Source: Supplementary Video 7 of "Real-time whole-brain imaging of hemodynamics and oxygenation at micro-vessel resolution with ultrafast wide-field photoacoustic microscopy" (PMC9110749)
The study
The authors build a fast photoacoustic microscope, which detects ultrasound from light-absorbing haemoglobin, and image cortical blood vessels in living, isoflurane-anaesthetised C57BL/6 mice through a cranial window under several challenges.

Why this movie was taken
It is the close-up of the ischaemic stroke experiment. Stages: baseline (5 min), permanent left carotid ligation (5 min), added temporary right carotid clamp (9 min), clamp removed (26 min). No dye is used. Four panels: top, greyscale vessel images at 532 nm; bottom, matching colour maps of haemoglobin oxygen saturation (sO2) from 532 and 558 nm. The two columns appear to be two cortical regions; which hemisphere each shows is not stated. No colour key is visible; red is probably higher and blue lower sO2. Images are computationally aligned and upsampled. Printed labels give stage and minutes; the clock appears to restart at each stage. Scale bar 100 µm.

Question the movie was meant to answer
Do the calibre, signal and oxygenation of individual cortical vessels change across the stages, and if so where and when?

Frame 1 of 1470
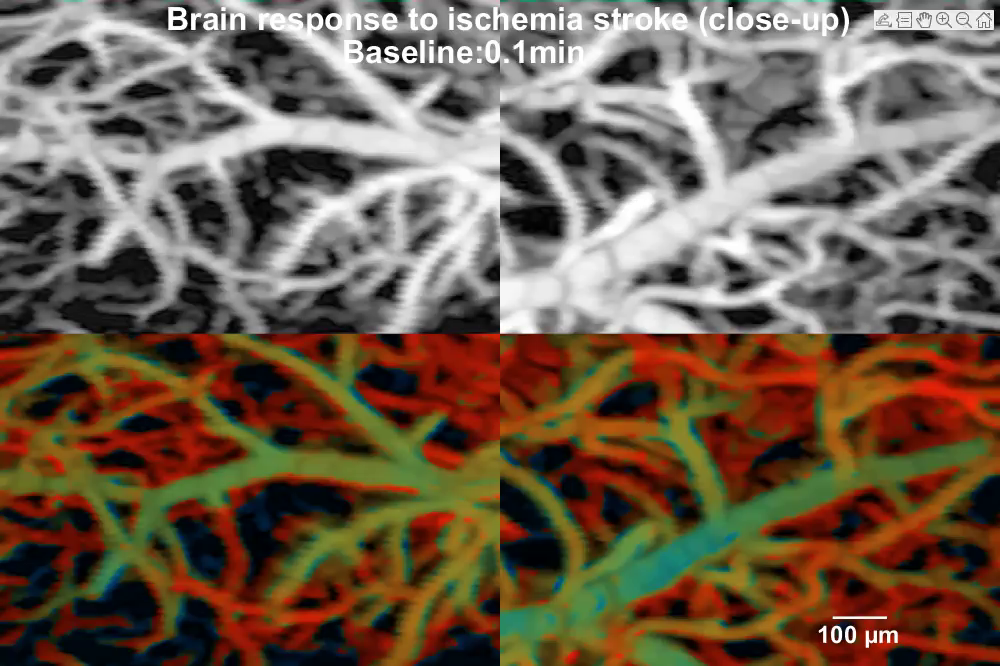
The cortex depends on continuous blood delivery: pial arteries spread over its surface, send blood down into arterioles and capillaries where neurons and glia take up oxygen, and veins collect the partly desaturated blood. Haemoglobin inside red cells is the contrast here. Absorption at 532 nm mostly follows how much haemoglobin a vessel holds, while comparison with 558 nm, where deoxyhaemoglobin absorbs more strongly, gives sO2.

At baseline both regions are filled with blood, from broad trunks down to a dense mesh of fine vessels. Each region's main trunk takes in several branches and reads lower in sO2 than the small vessels around it, assuming the usual map direction, so these are probably draining veins. The right-hand trunk, widening as tributaries join, has the lowest values. Slender, more saturated vessels crossing nearby are probably arterioles, although flow direction is not visible and sO2 in the faintest vessels is less certain.

The carotids feed this bed through the circle of Willis, so losing one can be partly offset by the other carotid and the vertebrobasilar supply. Tying the left, then clamping the right, tests that reserve, and releasing the clamp tests recovery. Isoflurane dilates cerebral vessels, so this baseline may already have used some of the reserve.

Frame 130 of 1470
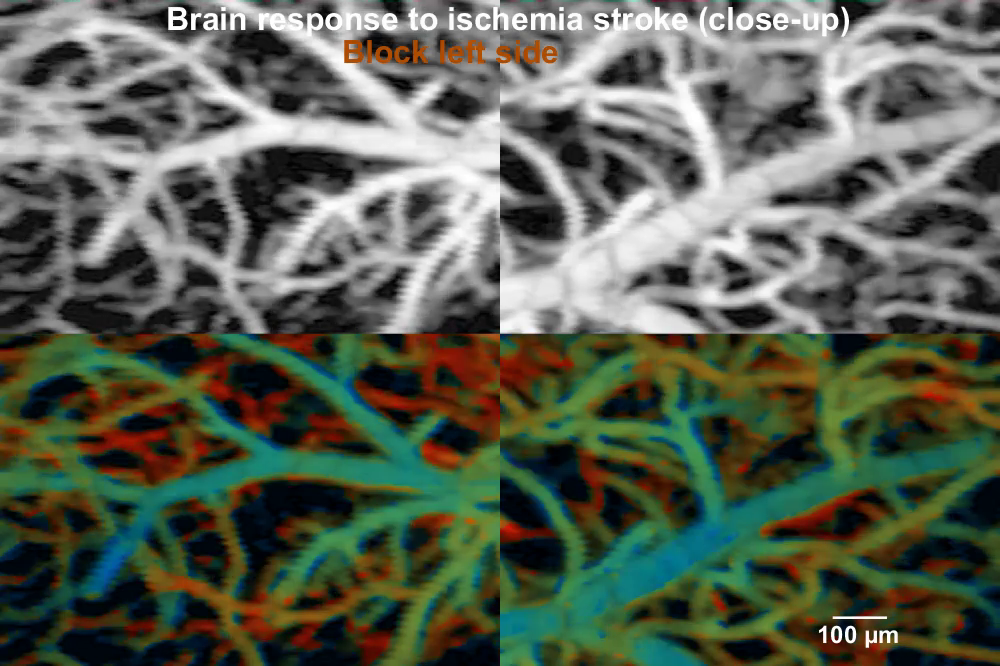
This interval does not yet show how the cortex responds to losing its left carotid. Through baseline both regions stay filled while oxygenation drifts up and down together in veins and slender vessels, as breathing, blood pressure or the two-wavelength calibration could cause under isoflurane. At the very end sO2 drops everywhere within a few seconds, and one unchanging image is then held for the whole time the block is announced without a clock.

The vessels in that held image match the last baseline views almost exactly, including the slender, probably arterial vessel crossing a venous tributary in the left region. Ligation should instead slow delivery first and desaturate veins most, because tissue strips more oxygen from each red cell. Here probable arterioles and veins desaturate together on both sides, so a systemic fall in oxygenation or a calibration shift is the better reading, and handling the animal for surgery could have caused either.

In the latest frame the held image is dissolving into the next recorded view. The apparent partial rebound of sO2, and the fading of that crossing arteriole, therefore come from mixing two moments and cannot be timed as a vascular response. The trunks remain blood-filled throughout.

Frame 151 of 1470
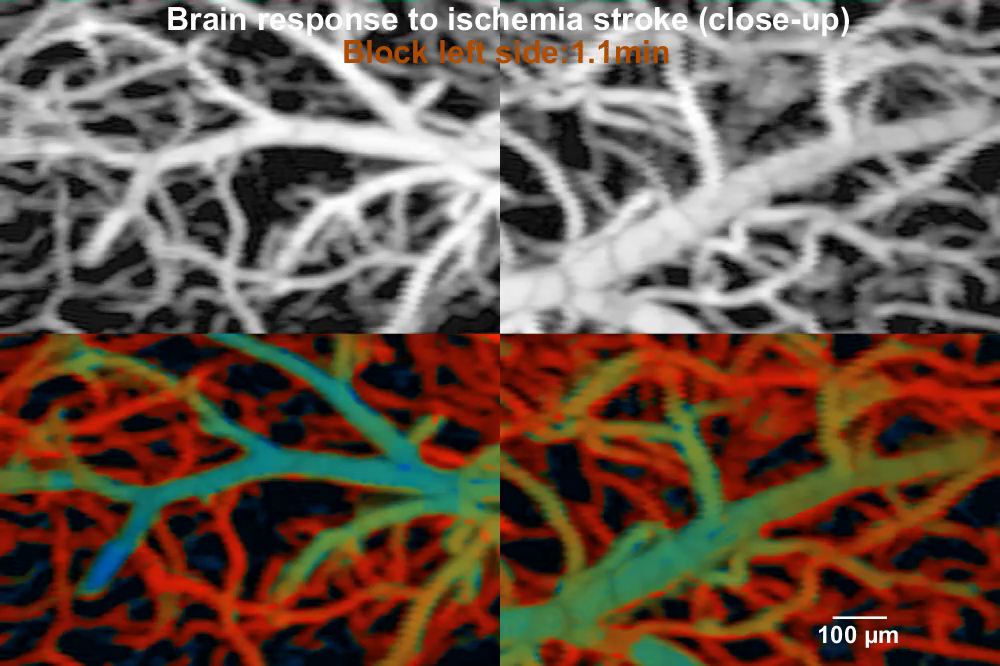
Losing the left carotid now shows as a venous oxygen deficit in the left region, while small vessels stay well oxygenated. From the first view with a running clock, at 0.1 min, most slender vessels on both sides read at or above their baseline sO2, so oxygenated blood still arrives, probably through the right carotid and vertebrobasilar collaterals. The left trunk, its oblique tributary and its lower tributaries are clearly below baseline, dip slightly more at 0.3–0.6 min and barely recover by 1.1 min. The right trunk is only slightly below baseline and climbs back to it.

A deficit confined to veins is what slower flow predicts: red cells linger in the capillaries and tissue takes more oxygen from each. Its concentration on the left points to less flow reserve on the ligated side. A shared systemic or calibration shift would have moved the small vessels too.

Filling also falls. The fine mesh thins slightly in both regions, and the upper part of the slender vessel crossing the left venous tributary is gone, leaving the vein exposed. That arteriole probably narrowed or lost pressure, although a small change of focus between recordings could contribute. The trunks remain blood-filled.

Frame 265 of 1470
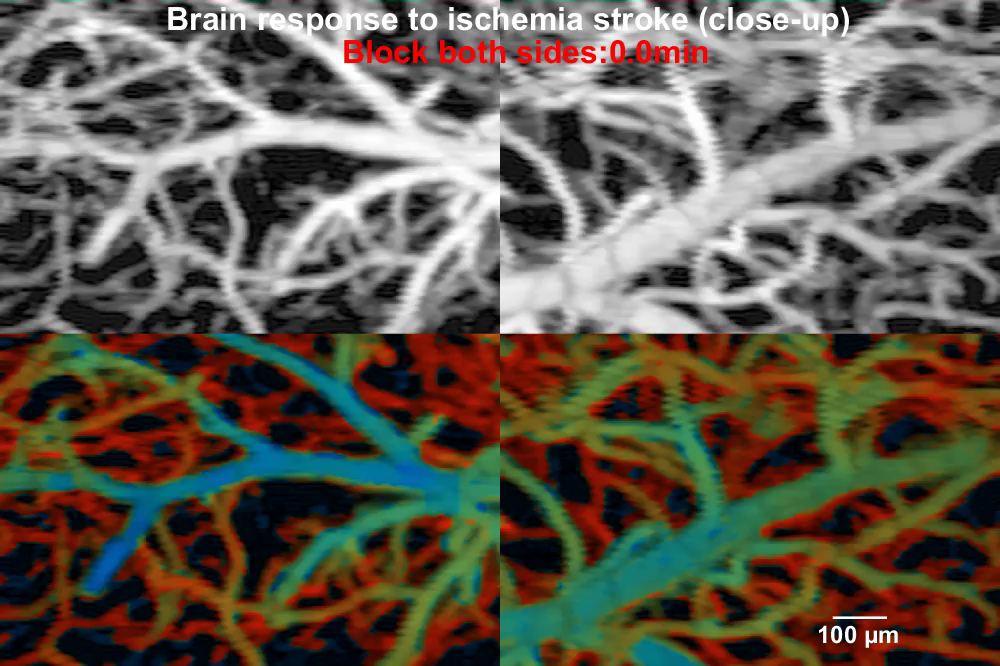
With only the left carotid tied, the left region's veins stay short of oxygen while slower swings pass through both regions. sO2 falls by 1.9 min, rebounds by 3.0 min and is lower again at 3.9 min. Veins and slender, probably arterial vessels swing together on both sides, so a shared cause is likely: breathing or blood pressure under isoflurane, or drift between the two wavelengths.

The left venous deficit is not explained by those swings. Even at the 3.0 min peak, when the right trunk reads about as high as at baseline, the left trunk and its lower tributary remain far below theirs. Tissue on the ligated side is therefore probably extracting more oxygen from slower blood, and collaterals keep the arterioles supplied without fully meeting demand. The upper part of the arteriole crossing the left tributary stays missing.

The steady look before the bilateral block means nothing physiologically, because one image from the end of the left-only stage is held there. The view labelled 0.0 min is still essentially that image, so it cannot show whether the right carotid clamp has had an effect. The trunks remain blood-filled, which does not show that flow is preserved.

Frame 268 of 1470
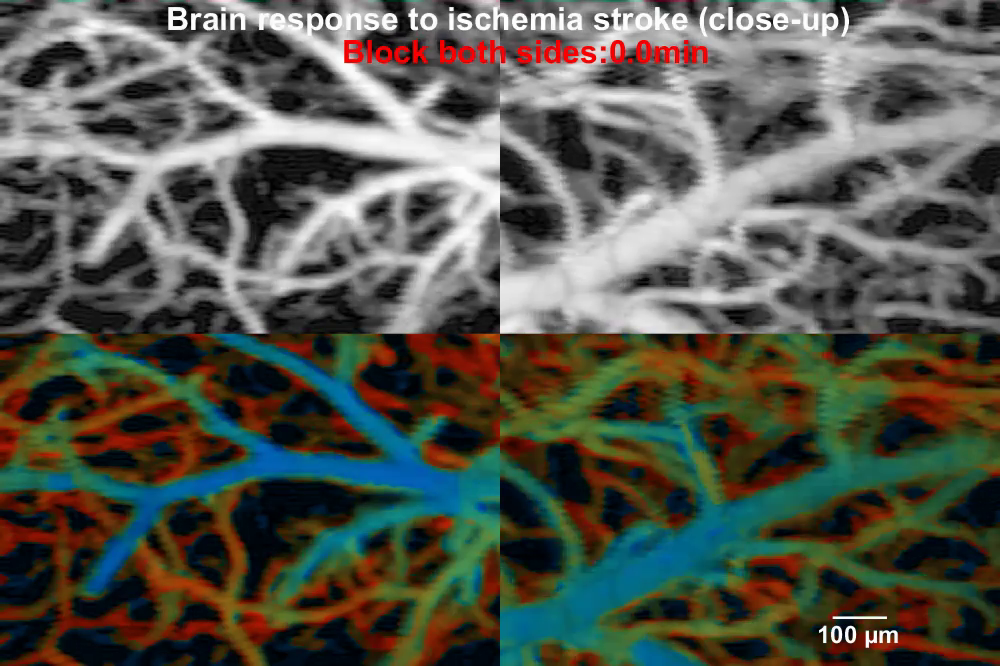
The bilateral block has been announced, but this moment mixes two states of the cortex rather than catching one. The frame is still mostly the image held from before the clamp, with a faint contribution, roughly a quarter, from the view that follows. The lower sO2 in the right trunk and tributaries comes from that incoming view, so it belongs to a later, unspecified moment after the right carotid was closed.

What can be said is the direction of change. The right trunk had read near its baseline, so it has far to fall, whereas the left trunk was already strongly desaturated and can change little. That difference in starting point is enough to make the right look more affected. It fits the right region having been supplied by the carotid just clamped, but does not show which side was better protected.

The vessels lie in slightly different positions in the two views. The softened mesh, the dimmed right-hand branches and the more saturated strip beside one tributary arise where they fail to overlap, so they are not lost filling or separate blood streams. No order of events or speed of desaturation can be read here.

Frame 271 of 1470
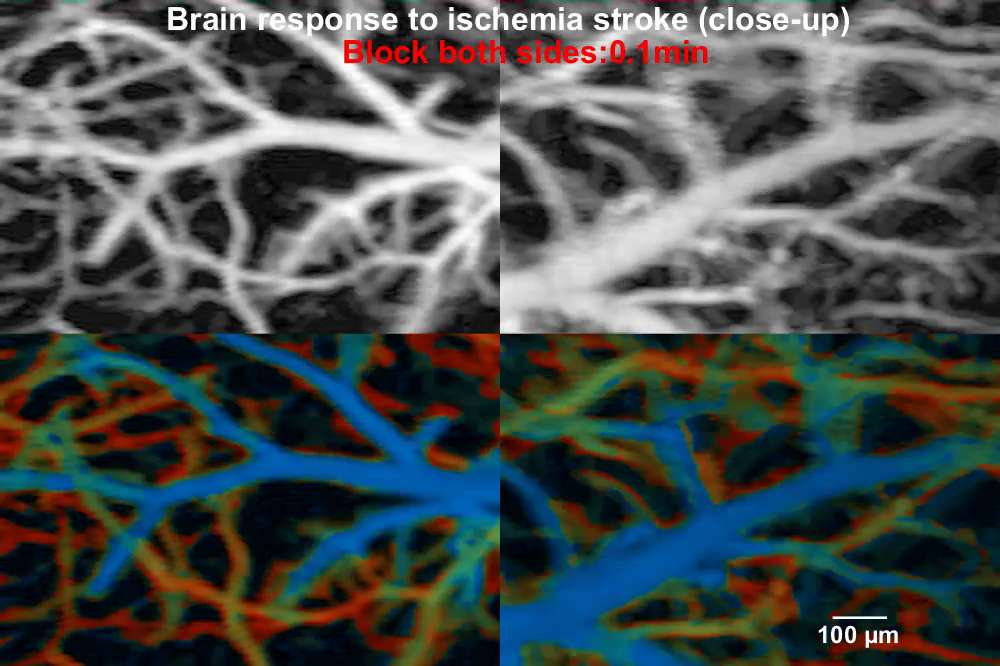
The cortex's transition into bilateral ischaemia is still hidden by a dissolve, now a little more than half way to the new view. The draining veins look much more desaturated than before the clamp while some slender vessels keep high sO2. That separation is the pattern expected when inflow falls: blood already in arterioles is still oxygenated, but red cells linger in capillaries and tissue that is still respiring strips them before they reach the veins.

Its timing cannot be taken from this frame. The earlier image and the new one are superimposed, so intermediate colours are averages and the apparent progressive fall within seconds is the fade itself. Some oxygenation shown in slender vessels also still comes from before the clamp.

The left trunk was already near the bottom of the scale, so its smaller visible change does not mean better supply. The right-hand fine mesh and small looping branch look broken because their positions differ between the two images. For the same reason the contrasting strip beside the right tributary is a mismatch between images, not an adjacent arteriole or an unmixed stream.

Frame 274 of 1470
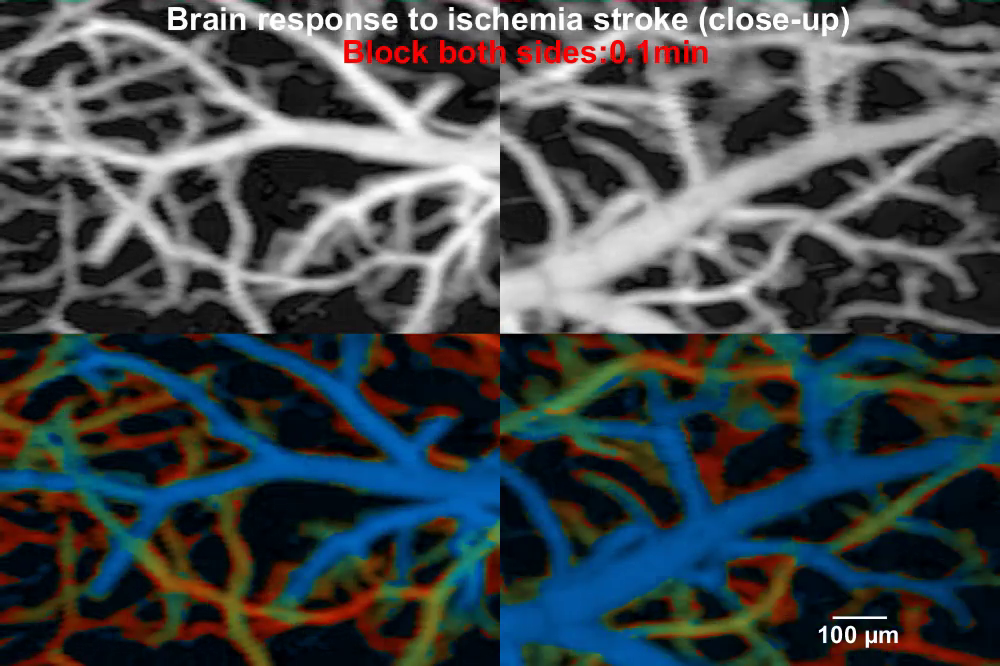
The cortex under bilateral block is now nearly visible on its own: at 0.1 min the draining veins of both regions are at the floor of the sO2 scale while slender, probable arterioles are still intermediate to high. The right trunk and its tributaries have made the larger fall, from near baseline, whereas the left trunk had little further to go. With both carotids closed, only vertebrobasilar collaterals remain, so slowed blood is probably being stripped of oxygen before it reaches the veins. Whether desaturation spread along the venous tree is unknown, because the intervening frames were a dissolve and a trace of the old image remains.

Filling has fallen as well. Wide dark gaps replace much of the fine mesh in both regions, and the right trunk looks narrower than before the clamp. Lower pressure downstream of the carotids would empty capillaries and let veins partly deflate, although a change in focus or brightness between recordings could exaggerate both.

One vessel goes the other way. The arteriole crossing the left venous tributary, missing during left-only block, is continuous again. It may have dilated or refilled from a collateral, but a focal shift between the two recordings is equally possible.

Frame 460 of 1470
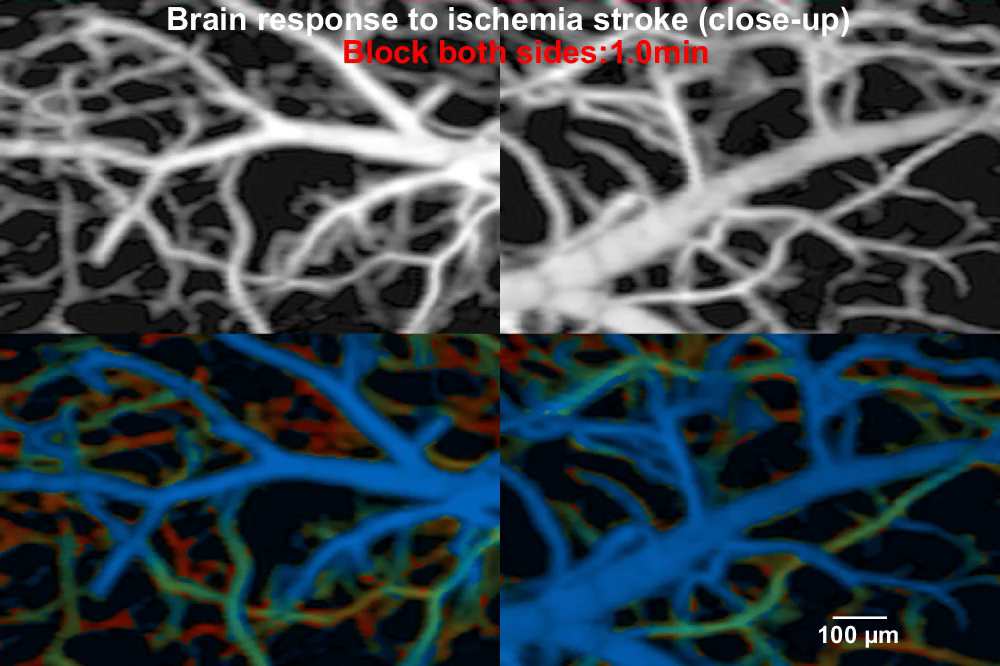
Bilateral blockage now holds the draining veins at very low oxygenation: both trunks and their main tributaries stay near the bottom of the sO2 scale from 0.1 to 1.0 min. Inflow is therefore probably too slow for demand, although veins this close to the floor could not show further worsening.

The slender, probable arterioles fare differently. They swing together in both regions, low near 0.3 min, high near 0.6, lower at 0.7, high again near 0.9 and low by 1.0, so about every 18 seconds in the later cycles. The veins cannot display such swings at the floor. Their synchrony across two hemispheres favours breathing, blood pressure or wavelength drift over local reperfusion. Several larger arterioles nevertheless end below their 0.1 min level, which may mean oxygen is leaving slowed blood before it reaches the capillaries.

Small vessels keep emptying: the mesh thins further and some slender left vessels look thinner and fainter, probably from falling pressure or constriction. Both trunks hold a steady width through this minute, so the decline is still mainly upstream of the large veins.

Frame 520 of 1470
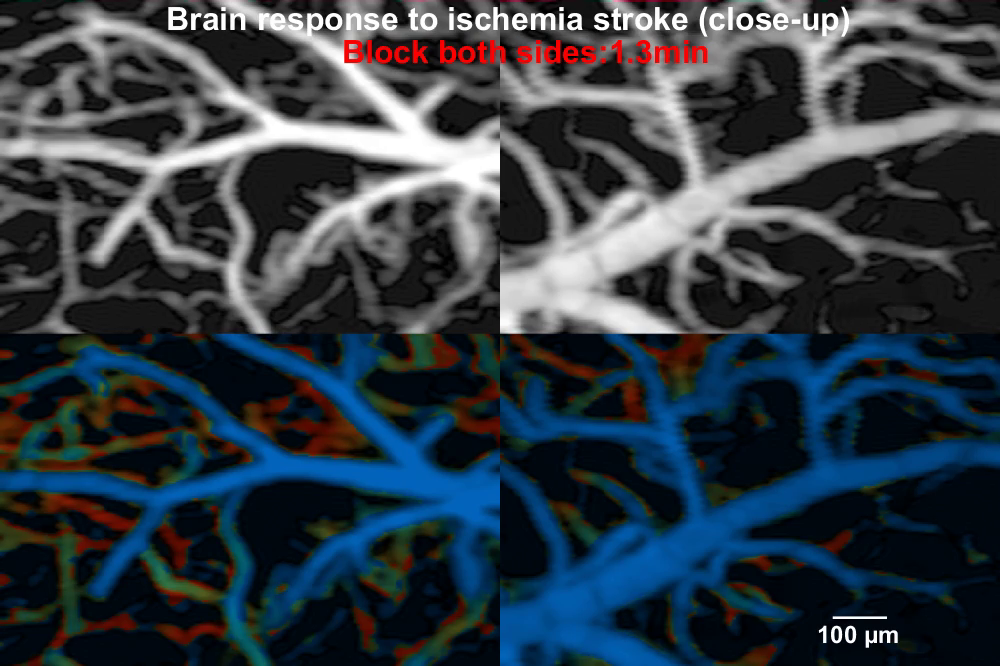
Cortical arterioles now narrow and lose their blood column, a step beyond the desaturation already seen. On the left, the lower arteriole crossing a venous tributary starts thinning at about 1.1 min and is gone by 1.3, exposing a wide, desaturated vein; the upper part of the other crossing arteriole also disappears. On the right, the slender vessel over the trunk's far end, the branch curving below the trunk and most of the oblique vessel near the upper tributaries follow seconds later. Each vessel empties within about 10 seconds. Neighbouring veins keep their calibre and 532 nm signal, so focus loss or scan jitter cannot easily explain such selective loss.

Pressure collapse could empty these arterioles, but they stayed filled for about a minute and then closed abruptly, which suggests active constriction. In rats under isoflurane, bilateral carotid occlusion triggers a spontaneous depolarisation after 155 ± 33 s, and flow falls 15–20 s later, probably because released potassium constricts vessels (PMC9259535). The closure here is earlier on the printed clock and nearly simultaneous in both hemispheres, so that mechanism is only a guess, and no electrical signal is recorded. If it is right, constriction would further choke residual inflow. Some slender left vessels persist, so the loss is not uniform.

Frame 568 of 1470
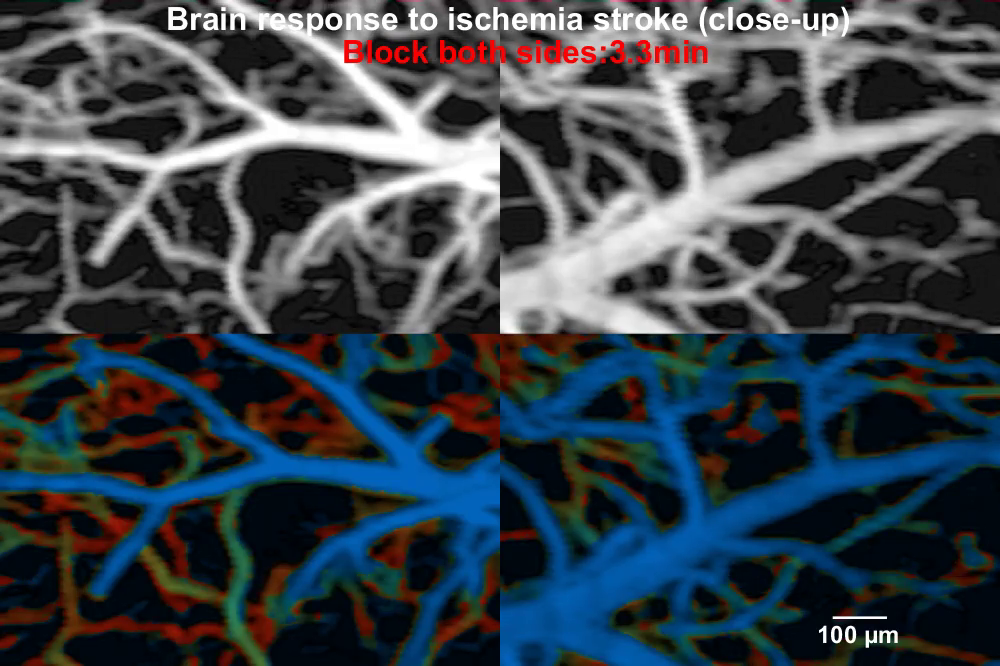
The closed arterioles refill while both carotids remain blocked, so their closure was reversible, but refilling is unsteady and incomplete. On the right, the slender vessel over the trunk's far end, the branch curving below the trunk and the oblique vessel near the upper tributaries are still missing at 1.6 min, return as thin blood columns by 1.9 min and then stay continuous but dimmer. On the left, the lower arteriole crossing the vein reappears with them at 1.9 min, is lost again at about 2.2–2.6 min and returns by about 3.2. The upper part of the other crossing arteriole remains missing.

Such prompt return argues against lasting clot and fits a passing constriction. The vessel wall may have relaxed as potassium was cleared or as acid and adenosine built up, letting collateral or backward flow refill it; flow direction is not visible. The second fade shows that filling is still precarious, with either vessel tone or perfusion pressure hovering near the closing point.

Refilling is not effective reperfusion. The returning right-hand arterioles carry low to intermediate sO2, and both venous trunks stay near the scale's floor. One winding vessel below the left trunk gains some oxygenation, hinting at slightly better local supply.

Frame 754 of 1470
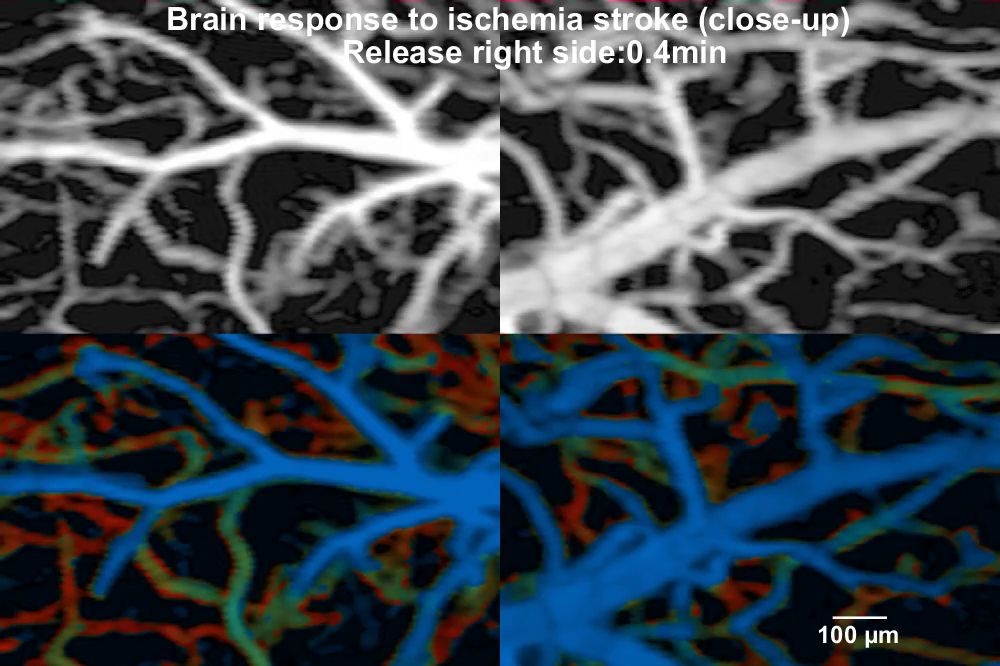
Releasing the right carotid has not yet visibly restored oxygen to this cortex. At 0.4 min both venous trunks and their main tributaries remain near the scale's floor. Arriving blood should cross the capillaries within seconds, so inflow is probably still weak, or oxygen-starved tissue is extracting nearly all it receives. Readings this close to the floor could also hide a small rise.

Venous volume changes before oxygen does. Between about 5.5 and 8.8 min of bilateral block the right trunk's visible width grows by roughly a tenth or more and then holds, while the left trunk stays narrow. Slow refilling through collaterals, or back-pressure from the venous sinuses, could distend it with blood that is still fully desaturated.

Small vessels show no sustained recovery. A reopened arteriole beside the right upper tributaries becomes better oxygenated at 6.4 min, but it falls back at about 7.0 and then only hovers slightly higher. The left winding vessel and fine mesh fluctuate in the same way, so part of this is shared. The right arterioles are thin but still present, supporting reversible closure, whereas the upper part of the left crossing arteriole is still empty.

